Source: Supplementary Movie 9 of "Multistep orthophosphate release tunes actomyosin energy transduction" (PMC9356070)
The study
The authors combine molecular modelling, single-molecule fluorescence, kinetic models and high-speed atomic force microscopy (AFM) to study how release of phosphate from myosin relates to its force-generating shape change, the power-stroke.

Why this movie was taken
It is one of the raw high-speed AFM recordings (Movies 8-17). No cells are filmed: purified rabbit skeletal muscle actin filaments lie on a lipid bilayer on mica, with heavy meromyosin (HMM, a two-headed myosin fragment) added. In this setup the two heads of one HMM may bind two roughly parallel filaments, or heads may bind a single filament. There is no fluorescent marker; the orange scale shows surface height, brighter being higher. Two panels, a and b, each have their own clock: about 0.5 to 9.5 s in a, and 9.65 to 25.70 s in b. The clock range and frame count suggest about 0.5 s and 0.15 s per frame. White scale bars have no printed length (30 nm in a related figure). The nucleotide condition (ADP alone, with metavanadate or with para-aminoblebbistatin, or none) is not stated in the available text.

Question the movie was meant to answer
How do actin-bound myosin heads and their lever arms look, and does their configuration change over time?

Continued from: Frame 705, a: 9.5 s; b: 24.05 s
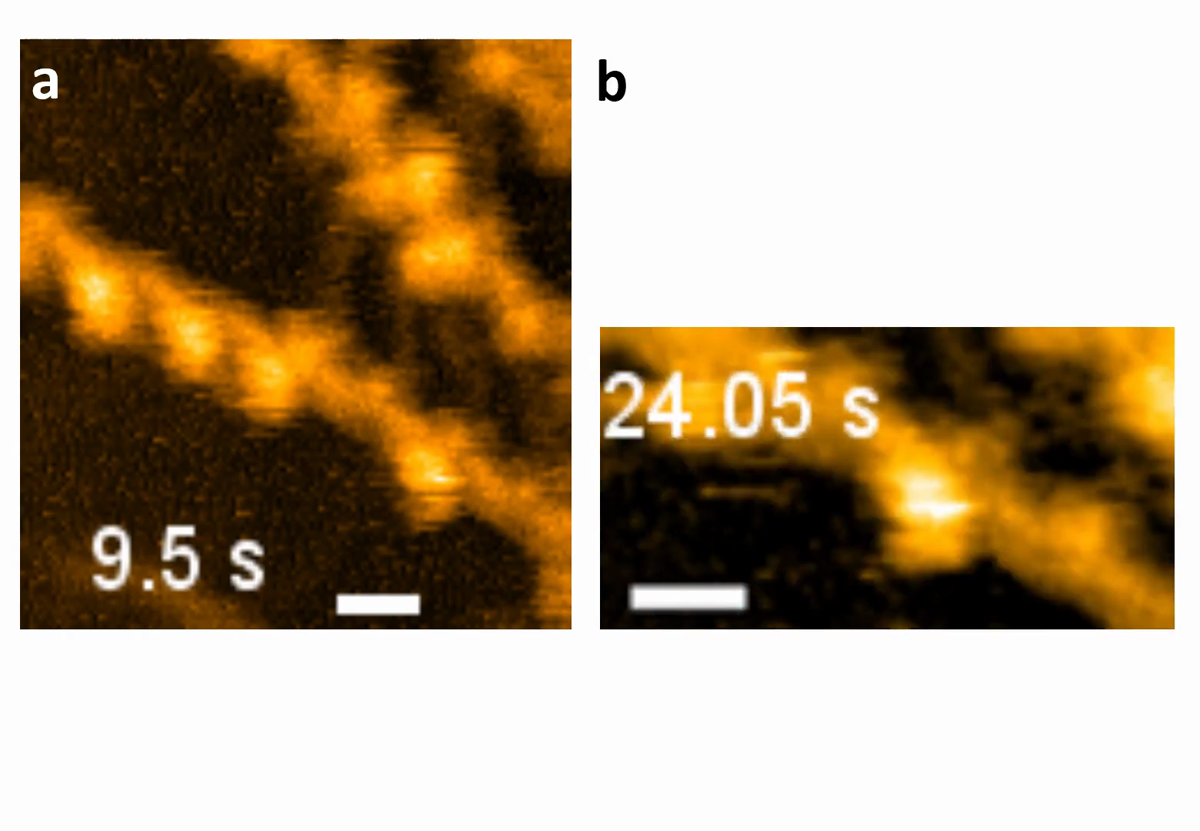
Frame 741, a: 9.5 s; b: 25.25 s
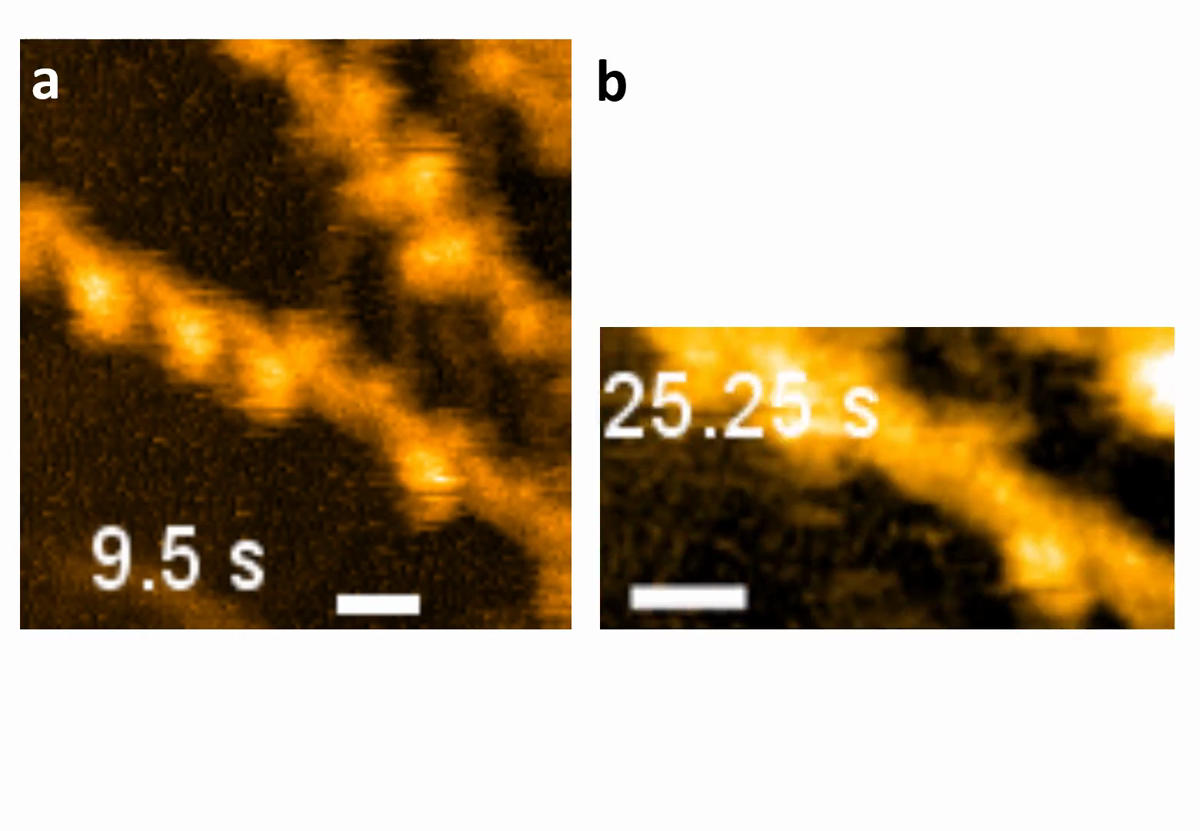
The docked HMM head, or close pair, leaves the lower filament only after one more brief hold, while another body stands about one actin repeat farther along. At 24.20 s the docked body is lower and cut by a sharp streak, and at 24.35 s only a small raised part shows above streaks. At 24.50 s it is tall and compact again in the same place, about 1.5 s after it first docked. By 24.65 s it is reduced to low, streaky material, and from 24.80 s the actin is smooth, so the head probably loosened, regripped or was replaced, then left.

At the farther site, a low swelling on actin at 24.05 and 24.20 s gives way at 24.35 s to a body standing about 12 nm further out on the head-bearing side, which holds through 25.25 s, about 0.9 s. Both sites are filled at 24.50 s, so the farther body is not simply the first head moved along; a separate HMM that docked or rearranged there is more likely, though a partner head is not excluded. Bodies on the upper filament barely move, so this is not drift.

The sideways change could be a whole head turning or being replaced, so it cannot be called a lever swing; for comparison, estimates of the power-stroke are 7–13 nm (PMC6073448). The low bulge nearer the third HMM persists.

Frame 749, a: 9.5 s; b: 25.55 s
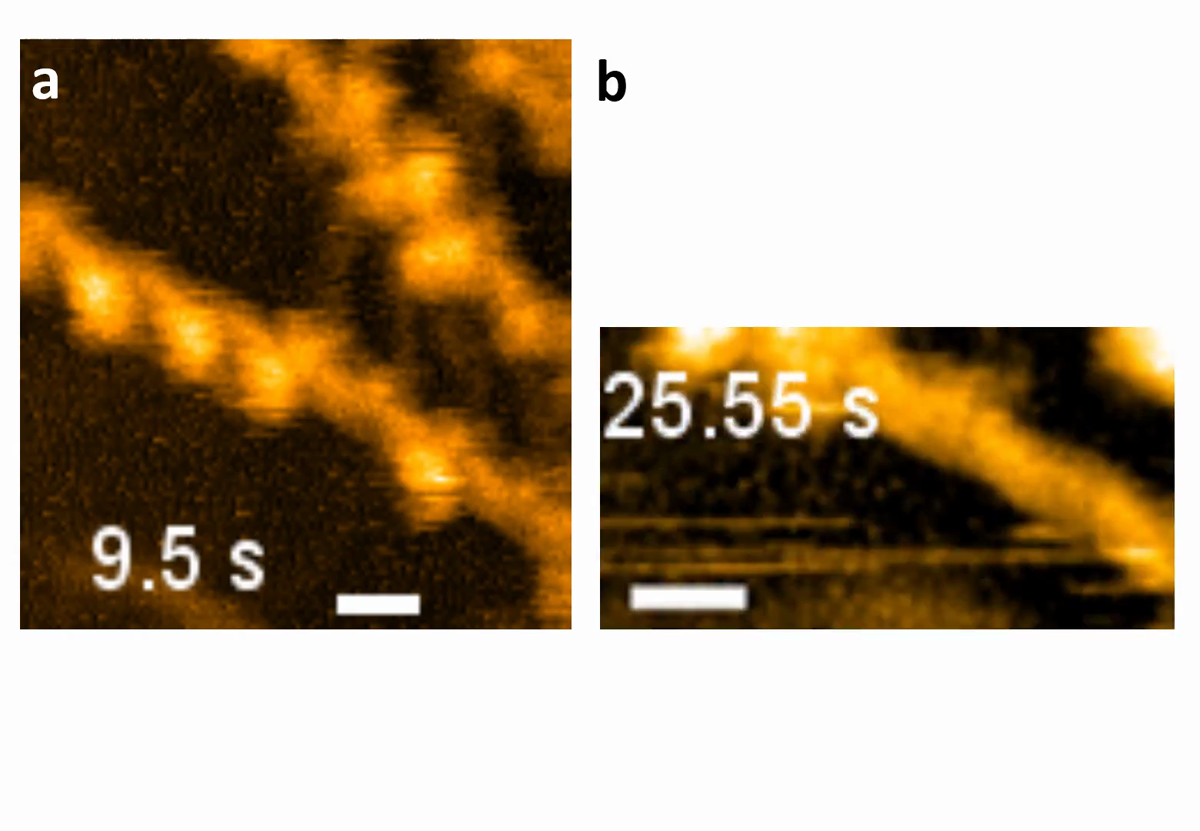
The HMM body that took up the farther site on the lower filament probably lets go, or is knocked loose, between 25.40 and 25.55 s, after about 1.1 s there. At 25.40 s it still stands on the head-bearing side, but its peak is less distinct and a low gap separates its outer part from actin. That outline could be a head with a lever region or partner head beside it, yet one scan cannot show a swing.

By 25.55 s only short streaks remain near a smooth stretch of actin. Long streaks over bare membrane share these scan lines, so a tip disturbance coincided with the loss and may have caused it; nucleotide-driven release cannot be inferred. The faint patch on the membrane might be released protein or background.

The low bulge nearer the third HMM is also much less evident from 25.40 s, perhaps detached, though the clock and display changes obscure it. The upper-filament body persists despite slight drift.

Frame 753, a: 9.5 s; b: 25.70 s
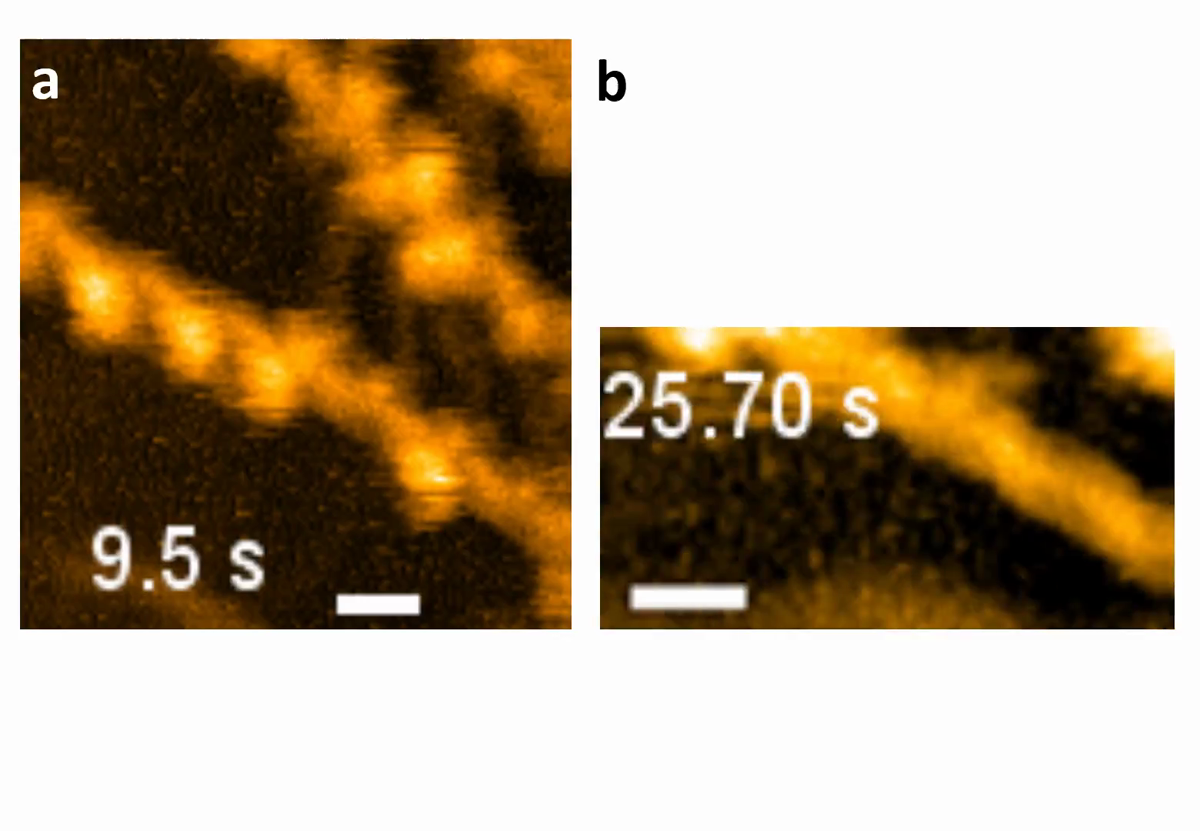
The released HMM has not rebound within the next scan, leaving the lower actin filament smooth along its visible length beyond the third HMM. The farther site has neither body nor streaks at 25.70 s, which supports real loss at 25.55 s rather than a head hidden by a scan disturbance, though the tip may still have caused it. The low bulge is not evident either, so that molecule has probably gone too, with the clock hiding part of the area. The faint membrane patch keeps its place and spans well over 30 nm, too broad for one freshly released head, so it is more likely background or other material brought in by drift.

A tall body near the third HMM's expected position and another on the upper filament remain, so the losses were local. The recording shows individual HMMs holding actin for many seconds while neighbours bind and leave within about 0.5 to 1.5 s, but it never clearly resolves a lever-arm swing.

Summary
Actin lies on a lipid bilayer and offers HMM a helical track. Each HMM head grips actin through its motor domain, and its lever arm joins that of the partner head. In other work, ATP detaches heads, and phosphate and ADP release accompany force generation; the nucleotide here is unknown. Three probable HMM bodies hold the lower filament through panel a (0.5–9.5 s), roughly 35 nm apart if the bar is 30 nm. A faint, low strand joins the region of the third to the upper filament in most of panel a. By 7.0 s bodies appear at two new sites and one is lost, under tip streaks; a fourth site, intermittent earlier, empties between 7.5 and 8.0 s. In panel b, mobile protein touches the fourth site from 12.80 to about 15.5 s and again from 15.80 to 20.30 s, while the third HMM stays bound. The fifth-site HMM leaves between 20.15 and 20.30 s and a body stands one repeat farther by 20.45 s. Two bodies there vanish together between 20.90 and 21.05 s. Later occupancies last about 0.3–0.6 s (near 22 s), about 1.5 s with interruptions (23.00–24.50 s) and about 1.1 s (24.35–25.40 s). By 25.70 s actin beyond the third HMM is smooth. Tip force may contribute to any loss.

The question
Partly. Bound heads appear as compact, tall bodies on one side of the lower filament, clearest at 0.5 and 9.5 s in panel a and at 18.05 and 23.90 s in panel b. The third HMM also has a smaller lobe toward the other filament, present in panel a and, in panel b to 15.50 s, staying about 14 nm from its main peak. The lobe could be a lever region or a second head, so lever arms are not securely identified. What clearly changes over time is occupancy: sites gain and lose bodies, leaving bare actin at 25.70 s. At 24.20–24.35 s protein at one site shifts outward by about 12 nm, but this could be a whole head turning or being replaced. No swing is resolved, and brightness rescaling, drift and tip disturbance limit smaller comparisons. Without the nucleotide, no configuration can be tied to phosphate release.

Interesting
First, HMM bodies favour one side of the lower filament at about one actin repeat. Helical site access, perhaps restricted by the membrane, could explain this; in another AFM study, muscle myosin heads fixed along a DNA rod also bound actin at about 36 nm intervals (PMC6881340). I am moderately sure of the pattern, less of the cause; bare-actin controls and different surface attachments would test it.

Second, protein contacts the fourth site for seconds without lasting docking, beside HMMs that hold. This could be a partner head searching on a tether, but confidence is low to moderate because the tip could cause the streaks. The strand beside the third HMM might be a tail, but also a membrane edge. Comparing single-headed S1 with HMM, at several tip forces and known nucleotides, would separate these.

Third, the fifth-site HMM is lost as a body appears one repeat along (20.15–20.45 s), and two bodies about 25 nm apart later vanish within one scan (20.90–21.05 s). Local rebinding or paired heads could explain these, but so could the tip, and at 24.50 s two neighbouring sites are filled together, which fits separate molecules. These are single events, so confidence is low. Event statistics at lower HMM density, or labelled heads, would test for coupling.

